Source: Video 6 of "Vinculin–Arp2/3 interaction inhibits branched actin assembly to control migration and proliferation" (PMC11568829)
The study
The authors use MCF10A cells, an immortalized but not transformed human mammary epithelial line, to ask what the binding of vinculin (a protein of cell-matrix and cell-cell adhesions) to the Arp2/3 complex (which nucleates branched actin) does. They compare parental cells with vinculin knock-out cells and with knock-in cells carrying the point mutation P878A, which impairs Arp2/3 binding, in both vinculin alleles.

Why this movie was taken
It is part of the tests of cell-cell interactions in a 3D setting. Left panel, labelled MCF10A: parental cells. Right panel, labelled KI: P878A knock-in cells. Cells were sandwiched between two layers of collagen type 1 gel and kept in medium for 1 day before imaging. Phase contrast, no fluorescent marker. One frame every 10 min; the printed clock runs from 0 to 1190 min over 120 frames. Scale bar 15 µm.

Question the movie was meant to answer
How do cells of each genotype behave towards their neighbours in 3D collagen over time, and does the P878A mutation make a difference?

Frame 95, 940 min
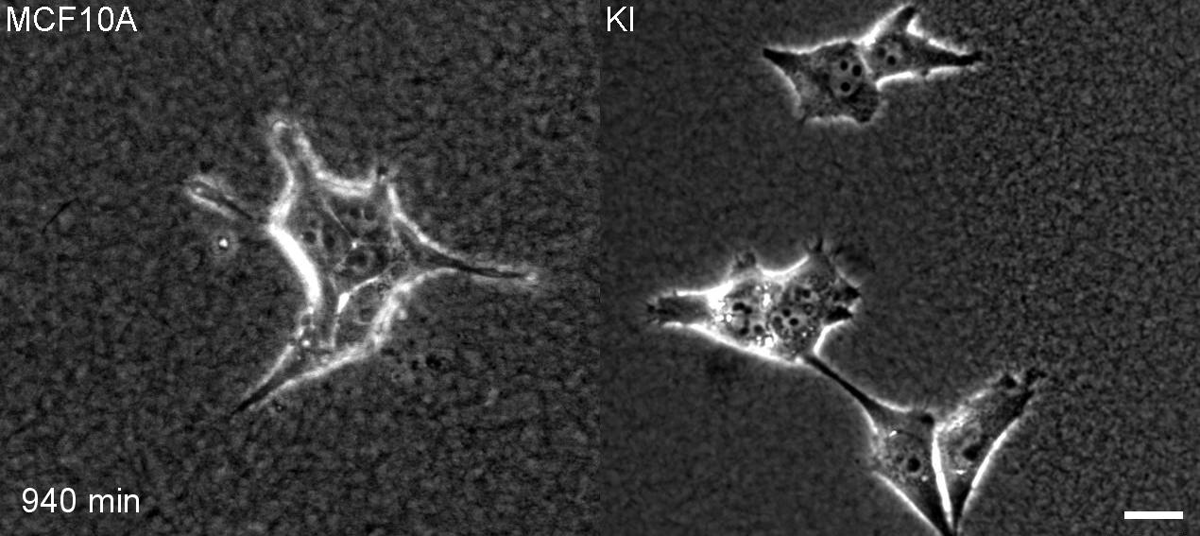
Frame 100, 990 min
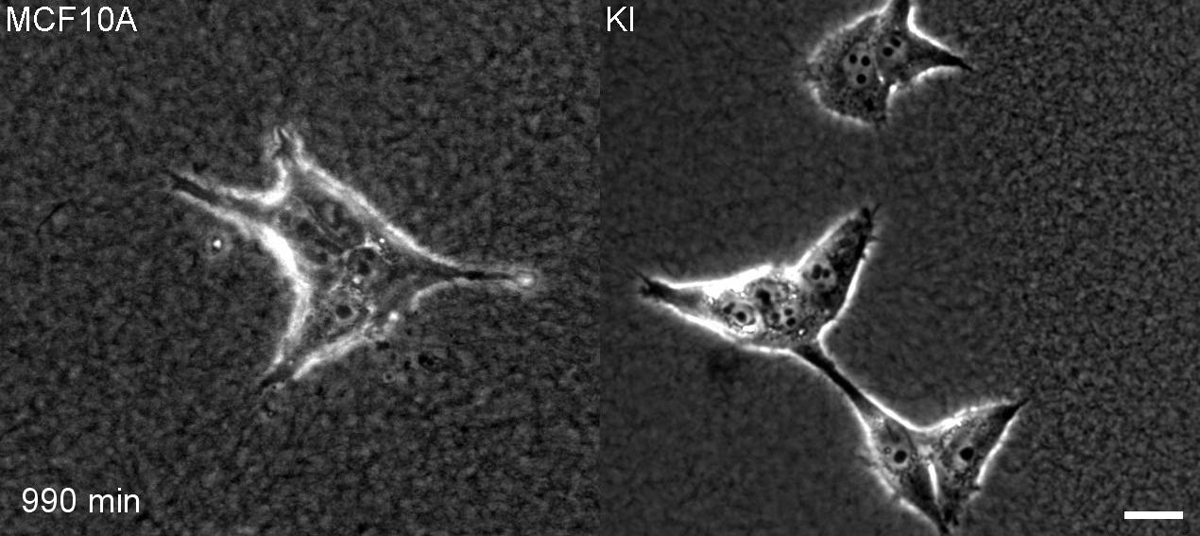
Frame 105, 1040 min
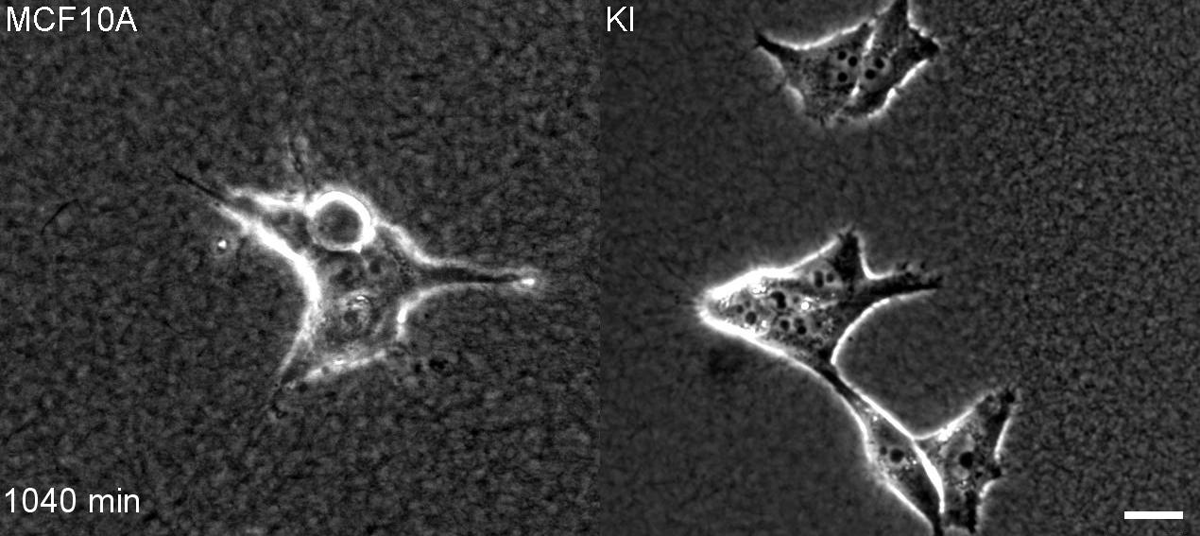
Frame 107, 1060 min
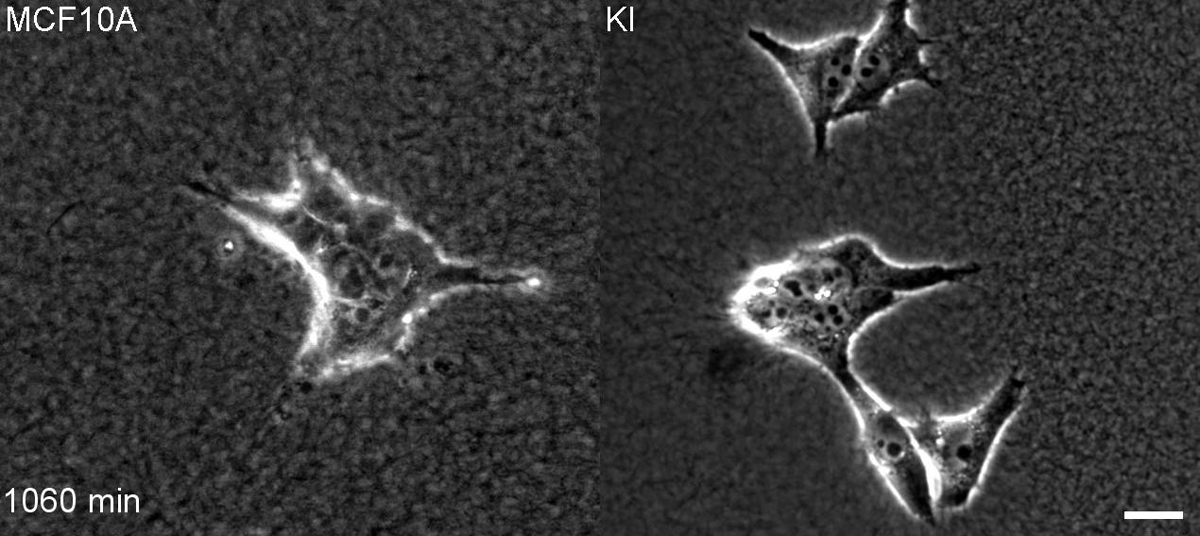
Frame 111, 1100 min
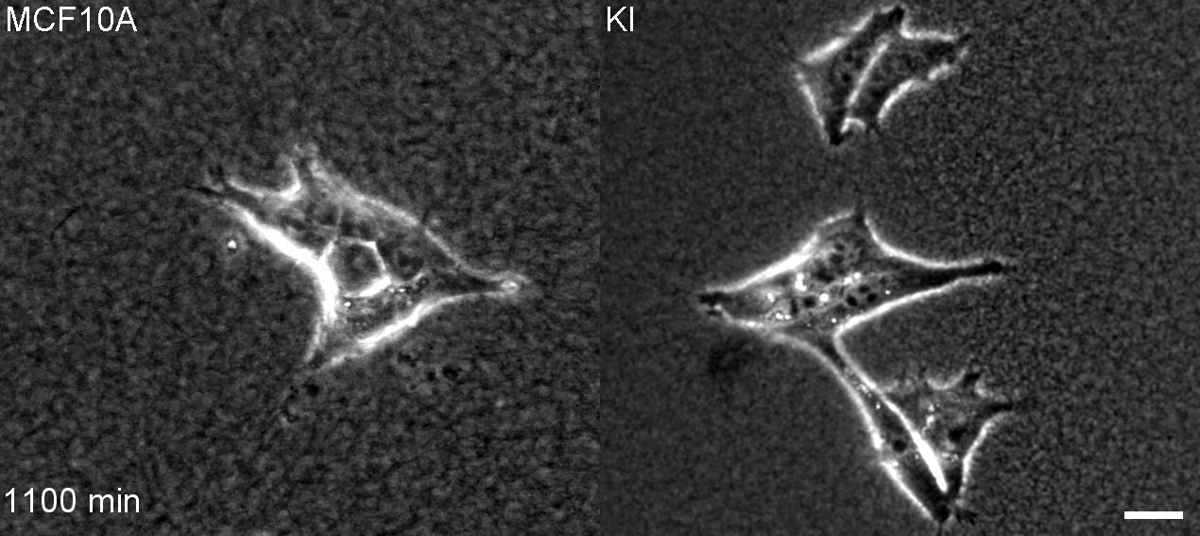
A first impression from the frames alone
The mutant sister junction repeatedly opens and reseals, sometimes as an enclosed gap between two points of contact. Frames: a bright cleft develops by about 910-940 min, becomes a wedge and then an enclosed oval gap (960-970), collapses to a short cleft (980-990), reopens along nearly the whole border (1000-1020), becomes enclosed again and closes to one line (1080-1100), then peels from its lower end (1120-1150) and swings back (1190). Contacts at both ends with a hole between them are not simple end-to-end unzipping. Inference: the cells can still protrude and meet, but cannot hold a continuous seal under load. This would point to a defect in maintaining or repairing adhesion rather than in initiating it. Alternatives are ordinary motility of two loosely joined cells, or thick edges producing the phase-bright line. There is one pair and no matched parental pair.

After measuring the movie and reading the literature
Moving daughter cells briefly gape and re-touch
In one pair of newly divided mutant cells, the border twice opened from one end, closed around a gap and shut again within 10-20 minutes; one pair without a matched normal pair cannot show that the mutation is the cause.

The test a genotype claim needs, many isolated sister pairs of each genotype with a membrane or cadherin label, could not be run. This movie has two isolated mutant pairs and no isolated parental pair.

The observation itself is real. One mutant pair, born at frames 80-82, shows a border that goes from nearly invisible (87-88) to slit, wedge, enclosed oval, short slit and back. Two enclosed gaps are resolved, at frames 98 and 110. Each has two bright rims and a gray middle (troughs of about 119 and 76 counts), a lumen of roughly 13-20 um2, and a bright span that peaks near 22-28 px and falls back one frame later. Drift is under 2 px and no frame is repeated. The middle is brighter than background, so a thin sheet of cell across the gap is not ruled out, and the automatic area depends on threshold.

In both cases (2 of 2) the gap was open at the lower end one frame earlier (97; 108-109), and became enclosed when the spread lower tips met again. At 10 min resolution this is end-opening plus re-contact, not a hole torn inside a closed border. Many other frames show only a bright line, which may be a narrow cleft or two thick edges.

The inference of a mutant adhesion defect is not supported. Enclosed gaps occur in 1 of 2 mutant pairs; the other pair has none in 70 frames, only a cleft when new and end notches late. Parental cells show bright pockets between cells at 60-69 and 91-95 that disappear. These are probably gaps, but by the same strict standard of two rims the parental count is zero, which speaks against my reading; those cells are in clusters, so the comparison is not matched. The paper counts mutant junctions dissociating 2.6-fold less than parental ones (p=0.009). That concerns whole separation, which never happened here, and does not measure partial gaping.

The likeliest account, about 0.7, is ordinary remodelling between two young motile daughters. Pull on collagen and protrusive closure are inferred; no force, actin, membrane or cadherin signal was recorded. Gaps quickly closed by protrusions are known in endothelium, and gapping borders in EGF-treated epithelium. The source passages, Figs 5, S6 and 7 and the review history do not describe partial gaping. What remains is one unremarked instance of familiar behaviour in a single pair.

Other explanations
1) P878A weakens maintenance or repair of adhesion (first reader). For: repeated gaping; 0 strict gaps in the parental panel. Against: 1 of 2 KI pairs only; the pair never fully separates; the authors count KI dissociation 2.6-fold LOWER than parental, p=0.009. That count scores whole disengagement and need not register partial gaps. About 0.1.
2) More active protrusion in KI cells without weaker adhesion. For: paper says the interaction inhibits actin assembly in protrusions. Against: no rate, one pair; paper claims KI contacts are less plastic. About 0.1.
3) Optical effect of thick or overlapping edges, or a thin cell sheet spanning the 'gap'. For: slit-only frames are ambiguous; trough above background. Against: two rims continuous with an open wedge one frame earlier. About 0.1 for the enclosed gaps; open for slit-only frames.
4) Immature post-mitotic contact: part of the best explanation. For: clear gaps 150-290 min after division; the top pair also has a bright cleft when new, 50-53. Against: the lower border was nearly invisible at 87-88 before gaping; the top pair is bright again, with end notches, at 104-120, long after its division.

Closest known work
Nearest for the behaviour: PMC5738342 (opened, passages), endothelial JAIL: small gaps between leader cells are quickly closed by Arp2/3-driven junctional lamellipodia. Same: gap then quick closure. Differs: labelled endothelium in 2D; in our movie the closing structure was not identified. What is left as new: only the sight of it in one MCF10A P878A sister pair in collagen.
Nearest for the experiment: PMC11568829 (source, opened): same movie, whole dissociation only.
PMC6119192 (opened, passages): junction-based lamellipodia make double junctions that merge; no gap opens; zebrafish endothelium.
PMC7140442 (opened, passages): EGF makes IAR-20 epithelial borders unstable, with gaps and lamella overlap; dense 2D culture.
PMC10173786 (opened, passages): Arp2/3-dependent lamellipodia-like folds support MDCK junctions; sub-micron.
PMC7815704, PMC12454053, PMC5868805: listing only.

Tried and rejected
Border width comparison by genotype: locked onto halos or spots in several frames, so no ranking; usable KI slits 2.1-2.8 um, parental 2.1-2.5 um at 58-62 but on a bright pocket. Automatic hole area: threshold-sensitive. Parental pocket area: isolated only at 93 and 95, merged with outer halos otherwise. Video 5 as control: unresolved. My first draft called the parental pocket a definite enclosed gap; it lacks two resolved rims, so this is narrowed to probable.

